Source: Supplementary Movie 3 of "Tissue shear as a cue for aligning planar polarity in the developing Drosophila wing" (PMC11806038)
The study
The authors image the wing epithelium of living Drosophila pupae, alter tissue stress genetically or physically, and measure cell movements and the core planar polarity protein Frizzled (Fz) at cell junctions.

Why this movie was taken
It shows wings in which Dumpy, an extracellular matrix protein attaching the wing to the surrounding cuticle, is knocked down throughout the wing (nub-Gal4, dpy-RNAi), for comparison with wild-type wings. The paper's matching figure gives the region as distal. Grey is Fz::sfGFP, at cell junctions. Three panels show three stages, labelled left to right 24-25h35m, 28-29h35m and 32-33h35m after pupal formation (APF); each has its own clock (h:min). 20 frames span 95 min, about 5 min apart. Dots mark tracked cells, coloured by their starting row along the image y-axis; lines are their trajectories. By the paper's convention, proximal is left and anterior is bottom. No scale bar is shown.

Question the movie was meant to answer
How do rows of cells move, in direction and speed, at each stage when Dumpy is reduced?

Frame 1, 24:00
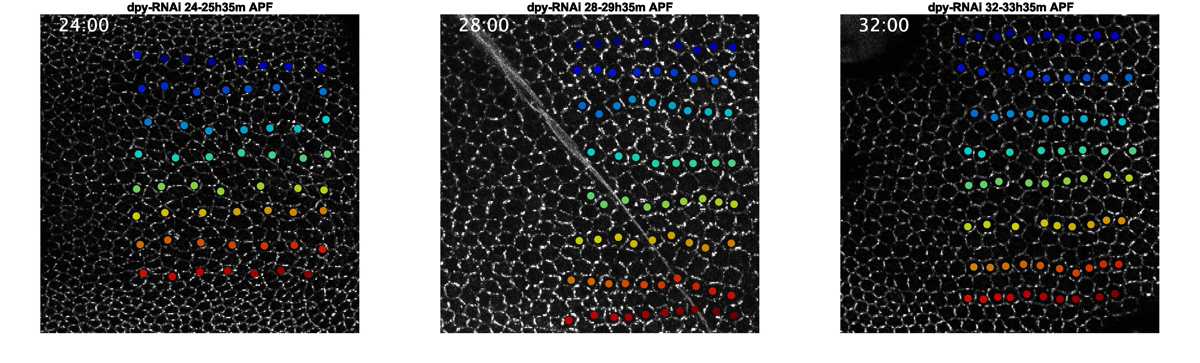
This is the pupal wing blade, a sheet of epithelial cells joined at apical junctions and overlain by cuticle. In wild-type wings, hinge contraction pulls the blade proximally while Dumpy in the extracellular matrix anchors its distal tip and margins to the cuticle. The resulting proximal-distal tension drives cell elongation, rearrangement and flow. Over the same period, the core polarity proteins sort to opposite cell ends, with Frizzled enriched distally. Knocking down Dumpy should weaken the anchorage, so the movie tests how cells move when the hinge's pull is poorly resisted.

At all three stages the epithelium is still a continuous sheet, and Fz::sfGFP marks its junctions in discontinuous, uneven puncta, as expected for clustering polarity complexes. Which side of a junction holds the Frizzled cannot be resolved here. At 24 h the cells vary in size and shape, and several in the anterior half of the close-up are stretched roughly proximal-distally, so reduced Dumpy has not abolished elongation here. At 28 and 32 h many cells look rounder and more evenly polygonal, perhaps reflecting relaxation and repacking, although these panels may come from different wings. The tracked cells start in rows running along the proximal-distal axis. No trajectories exist yet, so direction and speed remain unknown.

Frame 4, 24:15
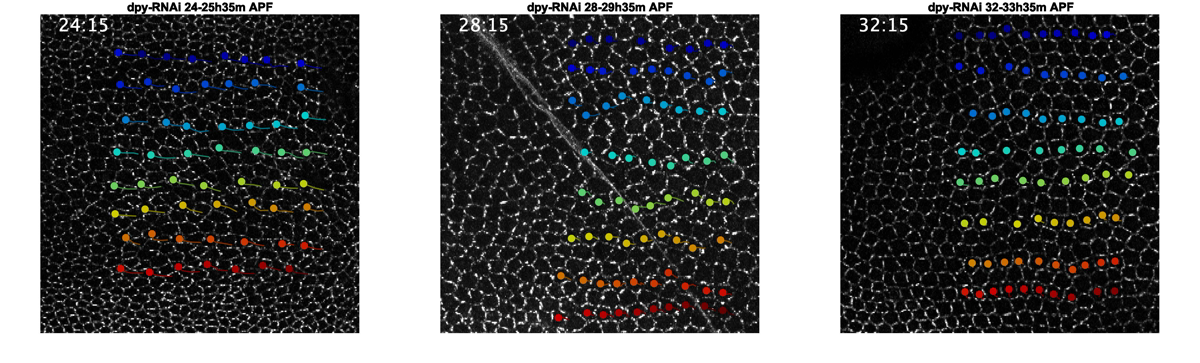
At 24 h the distal blade is flowing proximally as a coherent sheet. Tracked cells in every row move about 1.3 cell diameters in 15 min, fastest in the first 10 min, while the rows keep their order and spacing. They also tilt slightly posteriorly. That suggests bulk translation more than local intercalation. Hinge contraction is probably pulling a blade whose reduced Dumpy holds it poorly to the distal cuticle, though only the wild-type comparison can show whether this flow is excessive. A narrow dark strip at the distal-posterior corner was there from the start and has not clearly widened, so it does not yet show the margin withdrawing.

At 28 h the cells also drift proximally, but only about a third to half as far, with the anterior rows slightly ahead. At 32 h they creep by about a fifth of a diameter, and the most anterior row moves further posteriorly than proximally. The flow therefore weakens with stage, perhaps because hinge contraction wanes or the tissue nears a new force balance. Whole-sample drift could contribute to any uniform shift, and these short tracks cannot exclude it.

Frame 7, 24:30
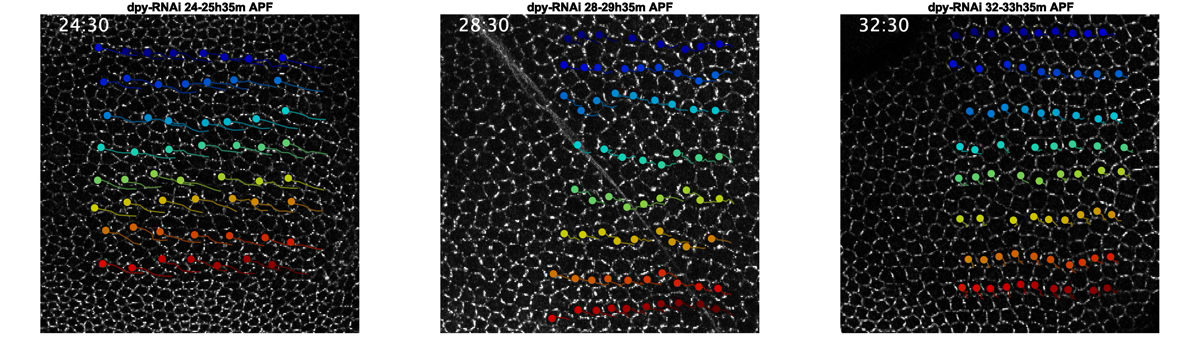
At 24 h the distal blade keeps flowing proximally at nearly its earlier pace, a little over one more cell diameter in 15 min, so the driving pull is sustained and not a brief recoil. All rows advance by similar amounts, and the spacing of cells along each row hardly changes. The sheet is therefore mostly being carried along, with little net stretching or shortening here. This fits hinge contraction dragging a poorly anchored blade, although drift of the whole sample could still add to so uniform a motion. The posterior tilt of the paths continues unchanged, perhaps because residual anchorage is uneven around the margin.

At 28 h cells continue proximally at roughly a third of that rate, now without a clear anterior lead. At 32 h they are not stationary: every row creeps proximally by about a fifth of a diameter, the outermost rows least, and almost as far posteriorly. The rows there also begin to shorten by about 2%, so the tissue is compacting slightly as it creeps. No tissue edge has advanced into view at 24 h, so margin withdrawal is not shown.

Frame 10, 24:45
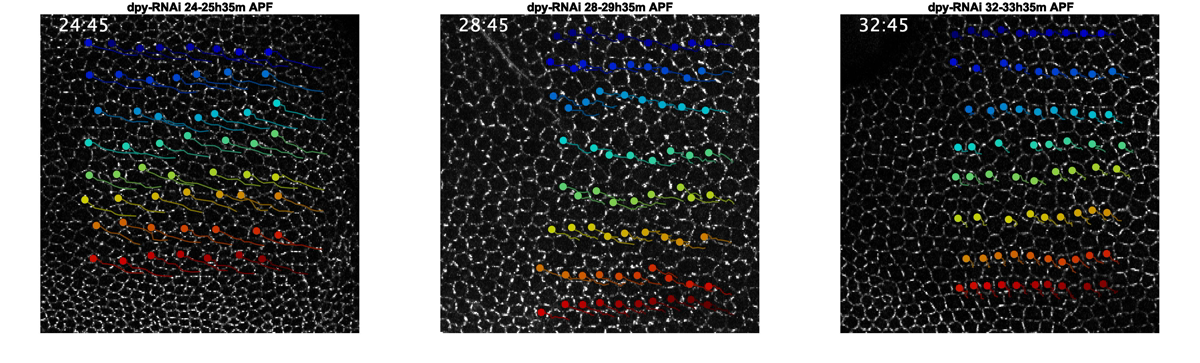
The flow changes tempo here, and differently at each stage. At 24 h the blade still moves proximally as a sheet, but at only about half its earlier pace. All rows veer more posteriorly, mostly in the first 5 min, and neighbours keep their order. A turn shared by every row suggests a tissue-wide change in force balance or whole-wing drift, more than local intercalation. The dark area at the distal-posterior corner also widens, so the tissue edge or a curved part of the blade may be coming into the field.

At 28 h the cells speed up by about 40%, to a little over half a cell diameter in 15 min, nearly matching the slowed 24 h sheet. In every row the proximal cells advance slightly further than the distal ones, a mild proximal-distal stretch of about 2%. The hinge's pull may still be partly resisted distally, though the difference is small.

At 32 h the proximal creep continues unchanged in all rows at about a fifth of a diameter, while its posterior component halves. The rows keep shortening slightly, so this region is slow but not at mechanical balance.

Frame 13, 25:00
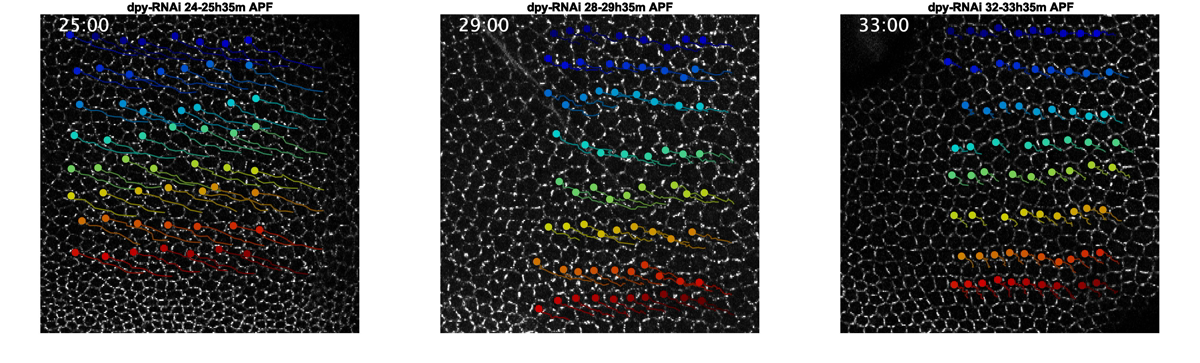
At 24 h the proximal flow recovers its early pace. Every row advances by a little over one cell diameter, fastest in the first 5 min, and still drifts posteriorly, so the slowing noted earlier was a pause, not the end of the pull. Distal cells gain slightly on proximal ones, mainly in the anterior rows, giving about 2% proximal-distal shortening. That would fit a distal edge that yields, but the difference is small and cannot separate loose anchorage from ordinary tissue deformation.

At 28 h the burst subsides to about a third of a diameter. Cells at the distal ends of rows now move about one and a half times as far as those at the proximal ends, clearly only in the most posterior row and the three most anterior ones. On average this reverses the mild stretching of the previous interval, so that hint of distal resistance did not persist. The blade perhaps relaxes or compacts after the faster pulse.

At 32 h the small proximal creep goes on in all rows at the same rate, about a fifth of a diameter, least in the most posterior row. The tissue is therefore moving slowly and has not settled at balance.

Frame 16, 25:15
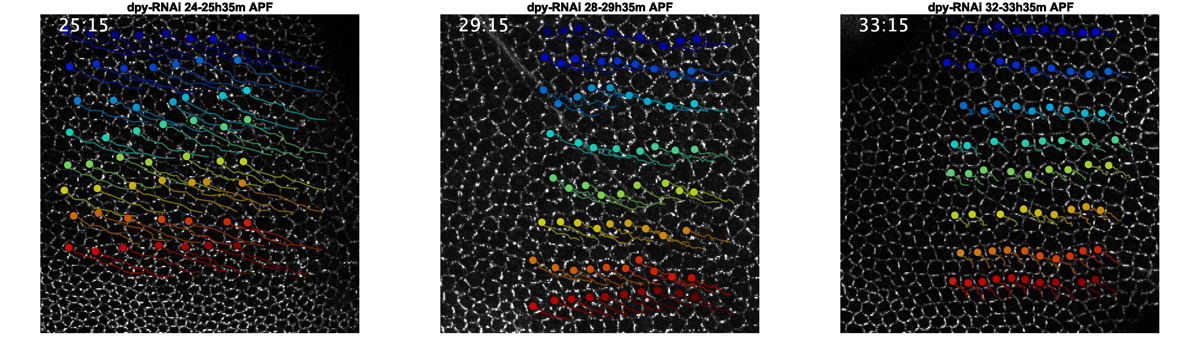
At 24 h the distal blade brakes again. Cells flow proximally early in the interval, then almost stop in the last 5 min, covering only about half a cell diameter while still edging posteriorly. Such pulses shared by all rows suggest an intermittent tissue-wide pull or whole-wing drift, more than local intercalation. Distal cells gain on proximal ones in every row, so the mild proximal-distal shortening persists, at nearly 3%, and becomes more convincing. Tissue would compact this way if its distal side followed the hinge's pull with little anchorage, though active cell contraction could contribute. The dark area at the distal-posterior corner is wider than at the start, bounded by dim cells. That fits either the margin following the sheet or tissue curving out of focus, and these frames do not decide between them.

At 28 h cells advance about a third of a diameter, with similar steps along the rows, so the earlier proximal-distal difference fades. At 32 h proximal creep more than halves, to about a tenth of a diameter, and posterior motion now equals it.

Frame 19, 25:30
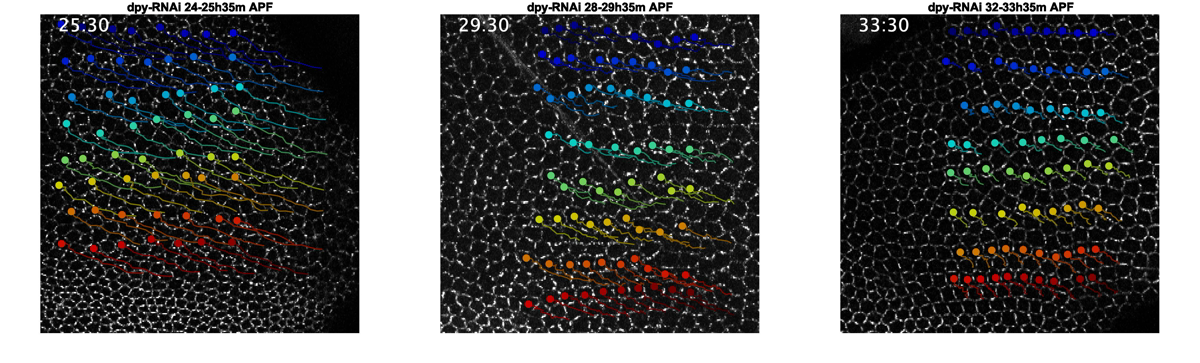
At 24 h the stall carries on for about 5 min, then the distal blade resumes flowing proximally, so the earlier braking was another pause. Net advance is only a quarter to half a cell diameter. Posterior displacement nearly matches it in many rows, so the sheet moves more obliquely than at the start. In every row distal cells again gain on proximal ones, supporting continued mild proximal-distal shortening of about 2%, as expected if a weakly anchored distal side yields to the hinge's pull. Rows still hold their order, with no clear intercalation. Dark areas flank the distal end, and the posterior one doubles in the 5 min when tracked cells barely move, so focus on a curved blade sets much of its apparent size.

At 28 h cells also nearly stop for 5 min, then move proximally at an even, slow pace, about a fifth of a diameter in all, with the rows nearly level. At 32 h proximal displacement is under a tenth of a diameter, at the limit of the tracking, consistent with near balance of forces.

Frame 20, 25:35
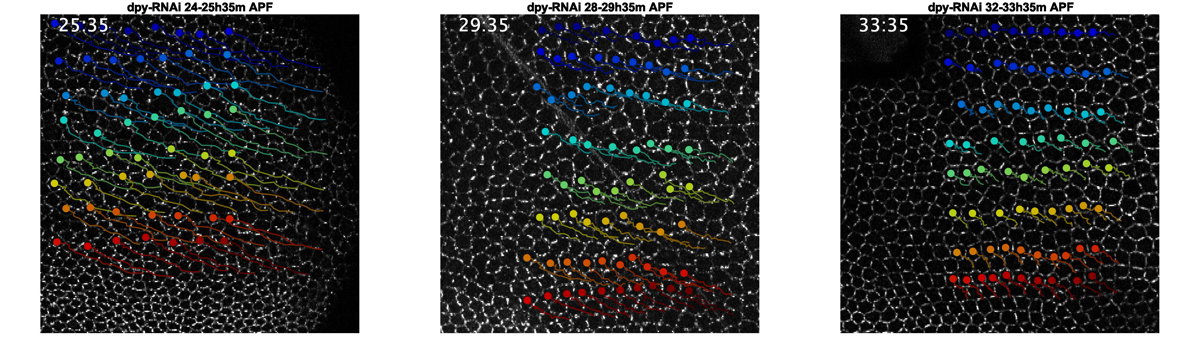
At 24 h the pull on the distal blade has fully resumed. All rows flow proximally by roughly a third of a cell diameter in 5 min, within the opening range of speeds, and posterior drift continues in all but the most posterior row, where it nearly stops. Individual steps vary too much to show further shortening here. The dark distal-posterior area shrinks while a dim rim now shows along the anterior part of the distal end. The rounded outline is probably the wing tip coming into the field behind the proximally moving sheet, but its jumps show that focus also shapes it.

At 28 h most cells barely advance, and at 32 h the proximal shift is near jitter. Over 95 min, net proximal travel is between five and six cell diameters at 24 h, a little over two at 28 h and about one at 32 h. With Dumpy reduced, this distal tissue flows early, in pulses, then slows. That fits hinge contraction pulling a weakly anchored blade and then waning, but wild-type tracks are needed to attribute the excess to lost anchorage, and whole-wing drift remains possible.

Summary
The pupal wing blade is a junction-linked epithelium. In wild type, hinge contraction pulls it proximally while Dumpy anchors it to the cuticle. With Dumpy knocked down, the distal sheet still flows proximally, and more slowly in the later panels. From 24:00 to 25:35 cells travel five to six diameters, with a posterior tilt throughout that steepens after 24:30, and they slow around 24:30-24:45 and 25:10-25:20. Rows keep their order, so translation dominates over visible intercalation, but after 24:45 they shorten by about 7% proximal-distally. From 28:00 to 29:35 cells cover a little over two diameters, fastest around 28:30-28:45. From 32:00 to 33:35 net proximal travel is about one diameter, a steady creep for the first hour that then fades. This fits a waning hinge pull on poorly anchored tissue, though tension was not measured and the panels may be different wings. Fz::sfGFP stays punctate at junctions; its polarity cannot be read here.

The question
All rows move proximally at every stage, with a posterior component. Mean proximal speed is roughly three and a half cell diameters per hour at 24 h, one and a half at 28 h and two-thirds at 32 h. Rows move similarly at 24 h. At 28 h and 32 h proximal speed is also similar between rows, but the anterior rows shift two to four times further posteriorly than the posterior rows. Within this genotype the movie answers direction and relative speed clearly, best seen by comparing 24:00, 28:00 and 32:00 with 25:35, 29:35 and 33:35. Intermediate frames show the uneven tempo. In the paper's wild-type distal movie the cells also flow proximally, about two diameters in 90 min at 24 h and just under one at 28 and 32 h, with little posterior drift. Reduced Dumpy therefore goes with flow two to three times larger at 24 and 28 h but hardly different at 32 h. The answer stays partial: absolute speed needs a scale, and one wing per panel leaves the size of Dumpy's effect uncertain.

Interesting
First, the tracked tissue at 32 h loses about 10% of its area, roughly 5% along each axis, and segmented cells shrink by a similar fraction. At 28 h it narrows by about 4% along the anterior-posterior axis, whereas at 24 h it shortens only proximal-distally. Apical compaction is the simplest reading, and cells of dumpy mutant wings are known to end up smaller [PMC4574473], but tissue curvature could contribute. Three-dimensional segmentation of apical areas would test it.

Second, the oblique line at 28 h does not travel proximally with the cells; if anything it shifts slightly the other way. If it is a cuticle crease, the epithelium is sliding beneath it, which argues against whole-sample drift at that stage. Its identity is uncertain and it fades. Z-stacks with a cuticle label, tracked together with the cells, would test this.

Third, cells anterior to the tracked rows at 24 h are smaller and more densely packed, about a fifth narrower, and remain so at 25:35, yet they flow proximally as fast as the rest of the sheet. They may be margin or vein territory, or a mechanically distinct zone. I am fairly sure of the packing, unsure of its identity. Vein and margin markers, with laser ablation to compare tension, would distinguish these.

